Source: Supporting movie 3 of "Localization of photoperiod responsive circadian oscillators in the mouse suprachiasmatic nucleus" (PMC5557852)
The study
The authors keep mice carrying a clock-gene luciferase reporter (Per1-luc or PER2::LUC) in long days (18 h light, 6 h dark) or short days (6 h light, 18 h dark), culture horizontal SCN slices and image their bioluminescence to study how day length affects rhythms across the SCN.

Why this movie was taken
It is the long-day PER2::LUC example; companion movies show Per1-luc and the short-day condition. The slice is 100 µm thick, from an adult Per2Luc mouse kept in long days for 3-5 weeks. Grey-scale brightness reports light from the PER2-luciferase fusion protein (brighter means more signal). One field shows the left and right SCN side by side; top is posterior, bottom anterior. Images are 1 h apart over days 1-3 in culture; the printed number runs from 0 to 71, read here as hours. The local time of the first frame is not stated. Scale bar 300 µm.

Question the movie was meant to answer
How does PER2::LUC signal vary over time, and does its level or timing differ between parts of the SCN?

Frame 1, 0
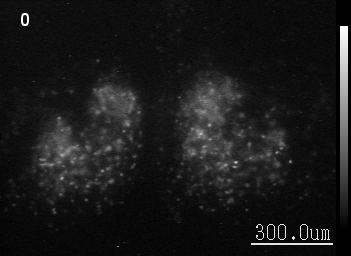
The two suprachiasmatic nuclei, the master circadian pacemaker of the mouse, lie either side of a dark midline, each a dense cluster of neurons that keep daily time individually. In each cell CLOCK and BMAL1 drive Per and Cry transcription; PER and CRY proteins build up, enter the nucleus and repress their own genes, then are degraded, so the loop turns about once a day. PER2::LUC is fused to this repressor, so its light follows PER2 protein abundance, several hours behind transcription. Neuropeptides such as VIP, together with synaptic coupling, normally hold the cells in an orderly phase pattern. In other work, long days widened the spread of single-cell PER2::LUC peak times in the anterior SCN, while posterior slices led anterior ones by about 2 h in long and short days alike [PMC5179103]; this slice, now free of light cues, tests whether PER2 carries such differences.

At this moment PER2 is modest but present in both nuclei. Posterior cells give a fairly continuous, hazy glow, whereas many anterior cells stand out as separate points against darker tissue, so cells there probably differ more in PER2 content or in phase, though cell density and depth in the slice could contribute. The left nucleus also has a dim notch between its posteromedial and lateral groups. One frame cannot say whether any region is rising or falling.

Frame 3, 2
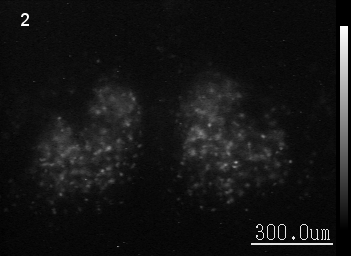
PER2 is now being lost faster than it is made across nearly the whole SCN, in left and right nuclei alike. The loss is uneven: the continuous posterior glow and both lateral groups lose more than 40% of their signal in two hours, as do many cells along the left anterior margin, while cells in the centre of each nucleus lose roughly a fifth to a third. Central loss is also slowing, especially on the left, so those cells may be close to their minimum. A steeper posterior fall does not by itself show which region is ahead in phase, because a deeper rhythm also falls faster.

Underneath, PER–CRY repression has probably already cut Per2 transcription. From other work, casein kinase 1 phosphorylates PER2, creating sites for β-TrCP that lead to ubiquitination and proteasomal destruction [PMC11223080], which eventually frees CLOCK–BMAL1 to restart the loop. Because every region dims together just after culture began, settling luciferin levels or culture stress could be adding to the clock's own decline; a later recovery at different times in different regions would separate the two.

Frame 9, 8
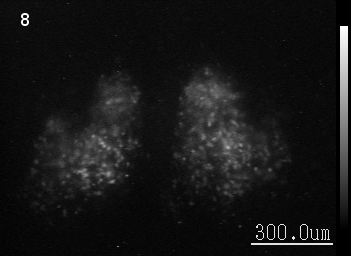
The SCN has passed from net PER2 loss into new accumulation, but not everywhere at once. The left central cells turn first, rising from about hour 3. The posterior cells of both nuclei continue to fade until about hour 4-5, then recover and are clearly rising by hour 8, most strongly in the right nucleus. The lateral groups turn last, near hour 6, and are still below their hour 2 level, whereas many sparse cells along the anterior margin are already gaining. In the right nucleus, a bright medial cluster fades as central cells just lateral to it brighten, so cells close together occupy different phases.

Where PER2 is rising, PER-CRY repression had probably lifted hours earlier, letting CLOCK-BMAL1 restart Per2 transcription before protein accumulated. This reversal, staggered by some 3-4 h between regions, argues against luciferin exhaustion as the main cause of the first decline. The early phase therefore belongs to central cells, with posterior cells close behind and lateral cells lagging slightly.

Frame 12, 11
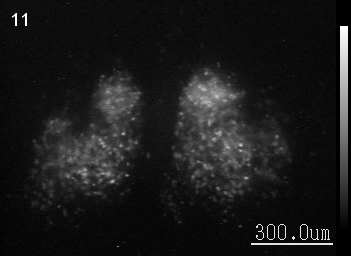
PER2 accumulation now spreads through almost all of both nuclei. The posterior cells rise steadily each hour, and those of the right nucleus form its brightest continuous region by hour 11. The lateral groups, which turned near hour 6, now climb strongly: nearly every left lateral cell gains about half as much again in three hours, and the right lateral cluster, cells bordering the midline and sparse anterior cells gain too. Lateral cells thus trail the posterior group by only an hour or two.

The central groups gain less. On the right they still climb by roughly a quarter to a third; on the left their rise is flattening by hour 10-11, and several of the brightest cells hold steady or dim. That population may be near a plateau or mixing rising and falling cells. A general gain in luciferin or light collection should have lifted all regions alike, although sharper focus could help single cells stand out.

In the rising cells, translation of Per2 mRNA now probably outpaces proteasomal loss. The staggered turns fit cells on the same loop at different phases, but peak times are needed to rank the regions.

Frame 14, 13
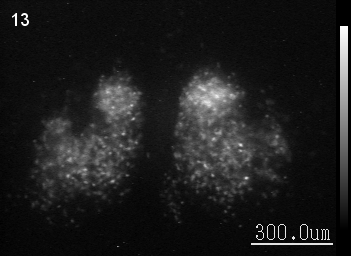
The central populations begin to split while PER2 keeps accumulating around them. Posterior cells of both nuclei brighten hour by hour, still most in the right one, and both lateral groups and the sparse right anteromedial cells gain too. In the left central region and the lateral half of the right central region, overall signal is nearly level: about half of the cells still gain while roughly a quarter fade, including several of the brightest. Many more medial cells of the right centre continue to rise. The central plateau I suggested at hour 11 is therefore the sum of cells at different phases, some already past their peak and so ahead of the posterior cells.

In the fading cells, PER-CRY repression has probably cut new PER2 synthesis below proteasomal loss; elsewhere translation still wins. Opposite trends in neighbours argue against a uniform luciferin change. In other work, a very long day (20 h light) shifted PER2::LUC rhythms of the SCN core and shell by different amounts [PMC4489020], but nothing here marks core neurons. The posterior and lateral peaks are still to come.

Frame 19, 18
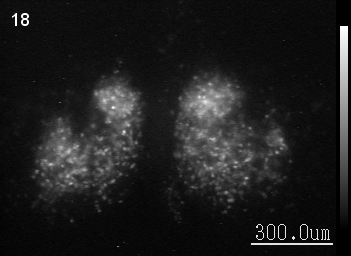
The posterior cells now reach the top of their PER2 cycle, while the body of the left lateral group still gains. The right posterior group brightens until about hour 15, then loses its most intense glow by hour 18; the left peaks around hour 16 with only a slight loss. With a trough near hour 4, the right posterior group's rise took roughly 11 h, plausible for a near-24 h loop.

The left lateral body keeps accumulating PER2, as do cells bordering the midline in that nucleus, while more of the central cells between them fade than gain; late cells thus flank an early centre. On the right, a compact lateral cluster brightens to about hour 16 and then eases, and most scattered cells anterior to it gain as well, whereas the central cells medial to it mostly fade. The sparse right anteromedial cells also fade after about hour 15.

The approximate sequence is therefore some central cells, then posterior, then lateral, with differences of only a few hours and much local mixing. Where PER2 is falling, degradation probably now exceeds translation, as repression by PER-CRY takes hold; modest tissue shifts could alter individual cells' sharpness.

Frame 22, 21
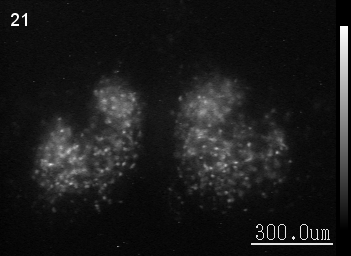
The posterior cells have now entered the falling half of their PER2 cycle together. Their glow drops hour by hour in both nuclei, by about 40% on the right and 30% on the left in three hours. Degradation probably exceeds PER2 synthesis here, because PER-CRY repression has already cut Per2 transcription.

The body of the left lateral group largely holds, topping out near hour 19, some 3 h after the posterior cells of that nucleus, although its posterior tip is already sinking. The right lateral cluster does not share this delay: it loses about a quarter of its signal, while many scattered cells anterior to it still gain. In the right central and anterior SCN, several individual cells hold or brighten while their neighbours fade. My order of some central cells, posterior, then lateral therefore describes averages; the central region mixes early cells with later ones.

A fading posterior glow beside persistent single cells recalls hours 0-2, as expected if a roughly 24 h loop is repeating. The opening fall was about twice as steep, however, a third of the posterior signal in its first hour against at most about a sixth per hour now, so an early culture or luciferin transient probably added to it. The present selective loss argues against general luciferin depletion.

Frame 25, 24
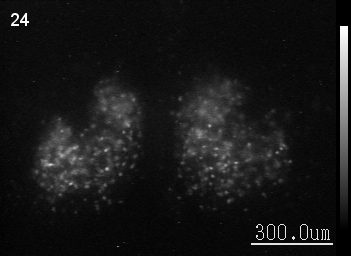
PER2 loss now extends beyond the posterior cells to much of the SCN. The posterior glow keeps sinking hour by hour in both nuclei, and the body of the left lateral group, which was holding at hour 21, now loses about a sixth of its signal, joining the posterior tip that began to fall earlier. That body therefore peaked around hour 19, a few hours after the posterior cells. The right lateral cluster also keeps dimming, apart from a few persistent cells.

Against this decline, some single cells gain PER2: a few in the left central region, and one at the anterior edge of the right posterior group, which brightens while its neighbours fade. These cells are probably still in their accumulation phase, with translation outpacing degradation, whereas PER-CRY repression has probably already cut synthesis around them. Neighbours can thus differ in phase by many hours even where the regional trend is clear, although a small focus shift could exaggerate single cells. If the posterior loop runs near 24 h, its next trough should come around hours 28-29.

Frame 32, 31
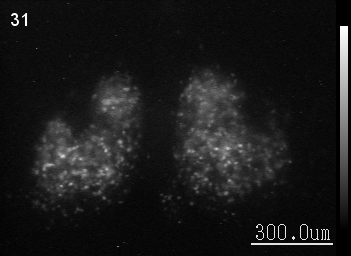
The posterior cells have completed one PER2 cycle and started another. Their glow sinks in both nuclei until about hour 26-27, turning at the posterior end slightly before the anterior edge, then recovers each hour to 31, when separate cells emerge from the haze. The previous trough was near hour 4-5, so this group repeats after about 22-23 h without light cues, as expected of a self-sustained loop with a free-running period a little under a day. PER-CRY repression has probably lifted, letting renewed Per2 translation outpace degradation.

The central groups again turn first, near hour 25, so many of their cells are already gaining PER2 while the posterior cells are at their minimum. Meanwhile several late cells decline, including some in the right lateral cluster, cells along the left nucleus's medial border and the single bright cell anterior to the right posterior group, which was brightest near hour 25. The phase order thus largely recurs. Sparse right anteromedial cells turn near hour 26 and are visible again by hour 28-31; their previous trough was near hour 4, so they repeat at the same interval as the posterior cells.

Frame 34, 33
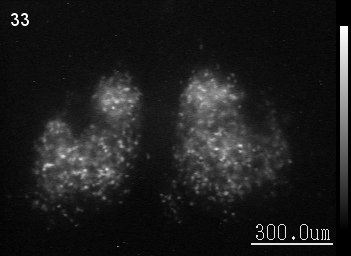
The posterior cells are now well into their second round of PER2 accumulation. Their signal climbs at each hour in both nuclei, by more than 60% on the right in two hours, where they again form the brightest continuous patch, while the tissue between them and the central cells stays dimmer. Two groups separated by the midline rise together, which fits similar phases in matching regions, though it does not show that the nuclei signal to each other.

The central cells, which began climbing earlier, still gain, but only by about a fifth; a few of the brightest hold. Most have therefore not yet reached their peak. At the left lateral tip, separate cells begin to emerge, and the right lateral cluster also rises, though from a low level and about an hour behind the posterior group.

Per2 translation probably now exceeds proteasomal loss in nearly all regions, most of all in the posterior cells. Unequal gains argue against a general rise in luciferin or light collection alone, although slightly sharper focus could accentuate single cells.

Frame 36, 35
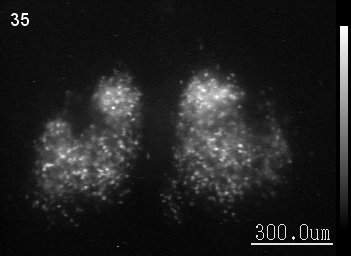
PER2 keeps accumulating through most of the SCN, fastest in the posterior cells, while the left central cells begin to level off. The posterior glow strengthens at each hour in both nuclei, most on the right, where it now clearly outshines the rest of that nucleus. In the left central region about half of the cells still gain, a few of the brightest soften and the total is close to its maximum. On the right, most central cells still brighten, except in the lateral half of that region, where the rise is slowing. The left centre is again nearing its peak ahead of the posterior cells, as around hours 11-13, so that phase difference has persisted through a full day in culture rather than collapsing into synchrony.

In the posterior cells, Per2 translation probably still outpaces proteasomal loss, while PER-CRY repression is probably beginning to curb synthesis in the earliest central cells. The left lateral tip and the right lateral cluster also gain clearly, whereas the sparse right anteromedial cells gain little more and are approaching their own peak.

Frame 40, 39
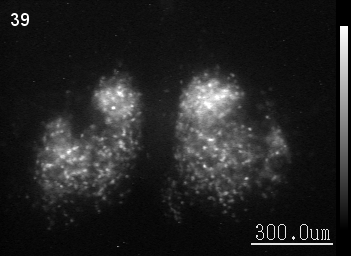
The posterior cells reach the top of their second PER2 cycle as the central and anterior SCN splits between rising and falling cells. In the right nucleus, the posterior glow intensifies until about hour 38, then changes little. Its brightest zone extends anteriorly, so cells at that edge rise and peak an hour or two after those at the posterior end. The left posterior group also tops out near hour 38. These peaks come 22-23 h after those of the first cycle.

Many left anteromedial and right anterior cells lose PER2, probably because PER-CRY repression has cut synthesis below degradation, but nearly as many of their neighbours gain, so those regions hold level overall. The sparse right anteromedial cells now soften after a peak near hour 37.

The right lateral cluster clearly accumulates PER2, by about a third, and the body of the left lateral group and cells bordering the midline gain too, repeating their late rise; only the left lateral tip changes little. Such opposite trends argue against a uniform change in luciferin.

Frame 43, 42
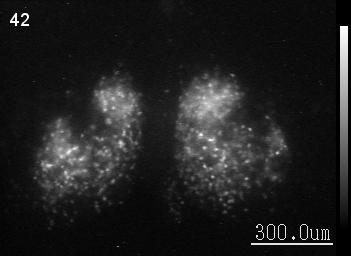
The posterior cells have passed their second PER2 peak and entered net loss, on the right from about hour 40 and visibly in both nuclei by hour 42. The right group loses its intense streaks first, leaving a softer haze. Its fall began around hours 16-18 in the first cycle, so peak and decline both recur after about a day. PER-CRY repression has probably cut Per2 synthesis below proteasomal loss across this group.

Elsewhere the decline is shallower and broken by late cells. In the right central region, several individual cells strengthen against fading surroundings, led by a bright cell at its posteromedial side that also stood out near hours 19-22. Single cells along the left nucleus's medial border gain as well. The body of the left lateral group slips only slightly after peaking near hour 40, while its posterior tip, past its peak since about hour 37, is falling. The right lateral cluster eases from its hour 39 peak, with a few cells still brightening. The sparse right anteromedial cells keep fading. These opposing trends argue against luciferin loss, although a small focus shift could sharpen single cells.

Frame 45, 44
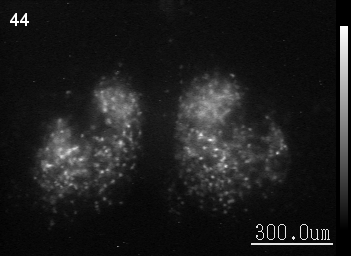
The posterior cells are now losing PER2 together in both nuclei, by about a quarter in two hours. On the right the remaining intense streaks give way to an even haze, so the decline that began around hour 40 now involves the whole group. The fall resembles that of hours 18-21, about a day earlier. With synthesis probably still held down by PER-CRY, continued PER2 phosphorylation and proteasomal destruction would set the pace of this phase.

Later cells still lag. In the right central region, the string of bright single cells holds its signal and one or two at its anterior end gain, while the tissue around them dims. The left lateral group is also past its peak but declines slowly, by about a tenth, and its brightest cells largely persist. The right lateral cluster, where a few cells were still gaining at hour 42, now softens by nearly a fifth. The sparse right anteromedial cells are fading toward their minimum.

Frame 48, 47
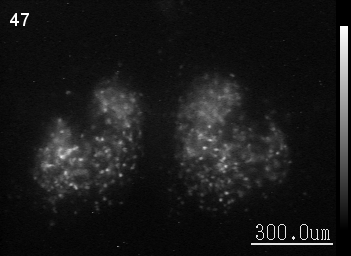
PER2 loss now runs through nearly all of the SCN, leaving a thinning set of late cells. The posterior glow sinks each hour in both nuclei, probably because PER2 destruction continues with little new synthesis. The left lateral group keeps slipping slowly, although its brightest cells persist, and the right lateral cluster dims further. Lateral cells thus follow the posterior group down, as they did around hour 24, though the left lateral decline is shallower than in the first cycle.

In the right central region, the bright string is not a single-phase group: its most posterior cells soften while a cell just anterior to them brightens. At the anterior edge of the fading posterior group a single cell emerges at the same spot as the one that brightened towards hour 25. It is almost certainly the same cell, so its late phase has survived a full cycle. Two cells at the anterior margin of the right nucleus and scattered cells of the left anteromedial region also gain. Focus could sharpen some of these cells, but steady gains beside steady losses favour differences in phase.

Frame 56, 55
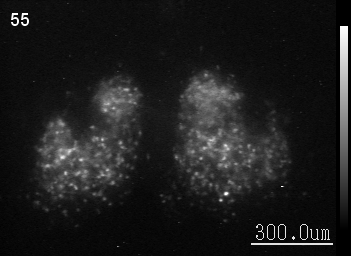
The posterior cells have closed a second PER2 cycle and begun a third. Their glow sinks in both nuclei until about hour 50, then climbs clearly by hours 54-55. With earlier troughs near hours 4 and 27, the loop is repeating about every 23 h. On the right, the posterior end turns near hour 49 and the anterior edge near hour 51, supporting the small lag within this group suggested at hour 39. PER-CRY repression has probably lifted there, letting Per2 translation overtake degradation.

Many central cells in both nuclei are also gaining, again after an earlier turn, near hours 48-49. Late cells move the other way: the single cell anterior to the right posterior group peaks near hour 49 and then fades, echoing its loss after hour 25, cells along the left medial border decline, and the right lateral cluster stays subdued. Two cells at the right anterior margin brighten right through the regional trough, and one becomes the brightest point in that nucleus, well above its level on earlier days. Sparse right anteromedial cells also reappear, again in step with the posterior cells.

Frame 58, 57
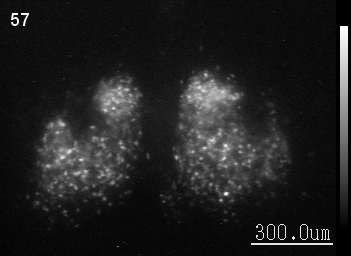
The posterior cells are in the steep part of their third PER2 rise. Their signal strengthens at each hour in both nuclei, by almost half on the right, and the posterior end of the right nucleus again becomes its brightest continuous patch. The tissue just anterior gains less at first, so the lag suggested within this group persists. In the rising cells, Per2 translation probably outpaces proteasomal loss while PER-CRY repression is still weak.

The central cells are still climbing, but more slowly: most on the right gain, by about an eighth, while on the left the gain is smaller and the brightest clusters soften slightly, so the left centre is nearing its plateau first. Cells at the left lateral tip, the sparse right anteromedial cells and cells bordering the midline also gain. The right lateral cluster rises from a low level. The two bright cells at the right anterior margin have stopped gaining.

This regional pattern closely matches hour 33, so the phase order has largely survived another day without light cues. The unequal gains argue against a general luciferin effect, although sharper focus may exaggerate isolated cells.

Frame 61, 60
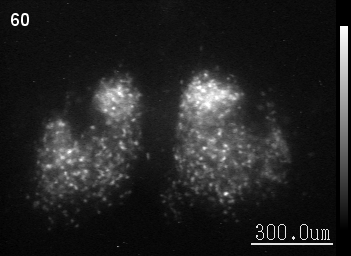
The posterior cells keep accumulating PER2 while the central SCN levels off, so the two populations part in phase for a third time. The posterior glow climbs at each hour, far more on the right. There its most intense zone spreads anteriorly by hours 59-60, so the lagging cells at that edge are now joining the rise. In the left centre and the lateral half of the right centre, gains and losses balance, with some of the brightest cells softening, whereas more medial right central cells mostly still gain. The bright pair at the right anterior margin now fades.

This resembles hours 11-13 and 35, so a central lead is still present on the third day, though it amounts to only an hour or two on average. PER-CRY repression is probably curbing Per2 synthesis in the earliest central cells, while translation still outpaces degradation posteriorly.

The sparse right anteromedial cells gain further, cells along the right lateral edge begin to emerge and those bordering the left midline rise by about a third. The left lateral tip tops out near hour 59, now about level with the posterior cells. Such differing trends do not fit a uniform luciferin change.

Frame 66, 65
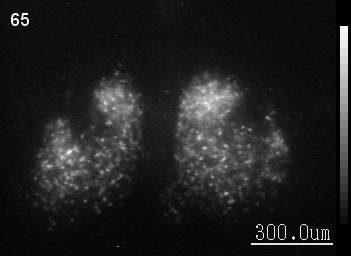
The posterior cells pass through their third PER2 peak and begin net loss. In the right nucleus their glow tops out around hour 61, then falls each hour to 65. The posterior end dims first, so the brightest remaining zone now sits further anterior, as expected if cells at that edge run slightly late. The left posterior group peaks near hour 60 and has weakened by a similar fraction. With earlier peaks near hours 15 and 38, the right group's peaks recur about every 23 h. PER-CRY repression has probably pushed Per2 synthesis below proteasomal loss here.

The right lateral cells lag: their cluster brightens to about hour 63 and separate cells emerge at and beyond its posterior end, repeating the late rise of hour 39. The left lateral group no longer shows that delay. Its tip has fallen by about a fifth and its body by about a tenth since hour 60, although its brightest cell persists. Its body peaked within an hour of the left posterior group, against about 3 h later on the first day. Most central and anterior cells soften. The right lateral gain argues against luciferin loss alone, although slight defocus could contribute to the softening.

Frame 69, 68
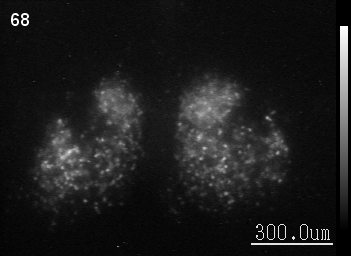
The posterior cells now lose PER2 together in both nuclei, for the third time in this culture. Their glow drops at each hour, by more than a third on the right, where the intense streaks give way to an even haze that lasts longest at the anterior edge, consistent with the small lag there. This repeats hours 18-21 and 42-44 at roughly daily spacing. PER-CRY repression has probably kept Per2 synthesis low, so proteasomal destruction dominates.

Later cells resist this decline. In the right central region, several single cells hold their signal and a small cluster toward its lateral side brightens as the surrounding tissue dims. The lateral groups are past their peaks but fall more slowly than the posterior cells: the right cluster by about a seventh, with its posteriormost cells still bright or brightening, and the left body by about a tenth, with single cells persisting. The left lateral tip fades faster. The sparse right anteromedial cells sink toward their minimum, as at hour 44.

Persistence of the late cells argues against luciferin loss as the main cause, although a small focus shift could alter individual cells.

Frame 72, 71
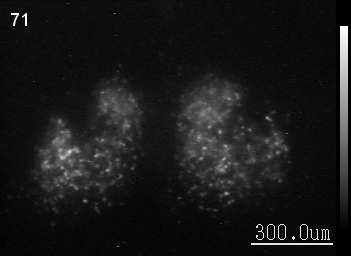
The SCN ends the recording in its third round of net PER2 loss, again led by the posterior cells. Their glow sinks hour by hour in both nuclei, and on the right it retreats toward the anterior edge, where the cells run slightly late. Proteasomal destruction probably still exceeds PER2 synthesis here. The left lateral group's brightest cells persist while its fainter signal slips, and the right lateral cluster softens, so lateral cells follow the posterior group down.

Against this decline, a single cell at the anterior edge of the right posterior group brightens against its surroundings, at the same spot as the one that peaked near hours 25 and 49. It is almost certainly the same cell, keeping a phase some 10-11 h behind the posterior cells around it. A bright cell at the right anterior margin also gains again, although focus could contribute.

Over three days, then, PER2 timing differs between regions and between neighbouring cells. Most cells keep their place in the order without light cues, but the left lateral group has nearly lost its lag and much of its amplitude, while the posterior rhythm stays strong. Showing that long days cause these offsets needs comparison across several long- and short-day slices.

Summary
Each SCN neuron runs a feedback loop: CLOCK-BMAL1 drives Per and Cry transcription, PER-CRY represses it, and PER2 is then degraded. PER2::LUC light follows the protein's abundance, not transcription directly. Over 71 h without light cues, this slice completed nearly three cycles. The posterior cells were clearest: their PER2 was lowest near hours 4, 27 and 50, and highest near 15, 38 and 61, a period of about 23 h on the right and slightly less on the left. Left central cells turned upward 1-2 h earlier and levelled off while posterior cells still climbed (hours 11-13, 35, 57-60); right central cells led less clearly. The right lateral cluster peaked 1-2 h after the posterior cells in every cycle, whereas the left lateral body lagged by about 3 h at first and less than 1 h by the third. The recording ended in decline, with a pattern resembling hour 0. The very first hours fell about twice as fast as later declines, so an early culture or luciferin transient probably added to them. The molecular steps are inferred; the movie shows only the balance of PER2 gain and loss.

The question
Yes for this slice: PER2::LUC signal rises and falls daily, and both its level and its timing differ between parts of the SCN. Hours 28 and 50 show a dim posterior haze beside brighter central cells, hour 35 the reverse, and hour 21 late left lateral signal. Average regional differences are only about 1-3 h, smaller than the spread among single cells in the anterior SCN, where peak times differ by roughly 4 h (standard deviation) against about 1.5 h in the right posterior group, though haze can make posterior cells look alike. It is therefore not a simple anterior-posterior split. Level also differs, with the right posterior group brightest at its peaks, though cell density, depth and focus contribute. The companion short-day PER2::LUC slice shows a narrower spread of phase across the tissue (about 1 h against 2 h), but it is blurrier and is a single slice. An early caudal and late rostrolateral SCN, and periods near 23.5 h, were also found after ordinary 12 h days [PMC3017566], so regional order alone does not show a long-day effect.

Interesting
First, the posterior end of the right posterior group rises and falls about 2 h before its anterior edge in all three cycles. This could be a small phase gradient maintained by coupling; in rat horizontal slices the caudal medial SCN has a shorter intrinsic period than the rostrolateral SCN [PMC9578605]. Confidence is good for the gradient and low for its cause; block VIP signalling or synaptic firing, or separate the pieces.

Second, late cells sit among earlier neighbours. One at the anterior edge of the right posterior group brightens at the same spot near hours 25, 49 and again by 71, 10-11 h after the cells around it. They could be a distinct cell type or respond differently to the same coupling signal. Confidence is high for the recurring phase and low for identity; stain for VIP and AVP afterwards.

Third, the left lateral group lost most of its lag and more than half of its amplitude over three days, its troughs rising, while the posterior rhythm stayed strong. A long-day phase pattern may be relaxing once light cues stop, or cells there may be drifting out of step; single-cell rhythms also weakened, so dispersal alone does not explain the damping. The right lateral cluster kept its lag, so confidence is moderate; compare more slices of both day lengths.

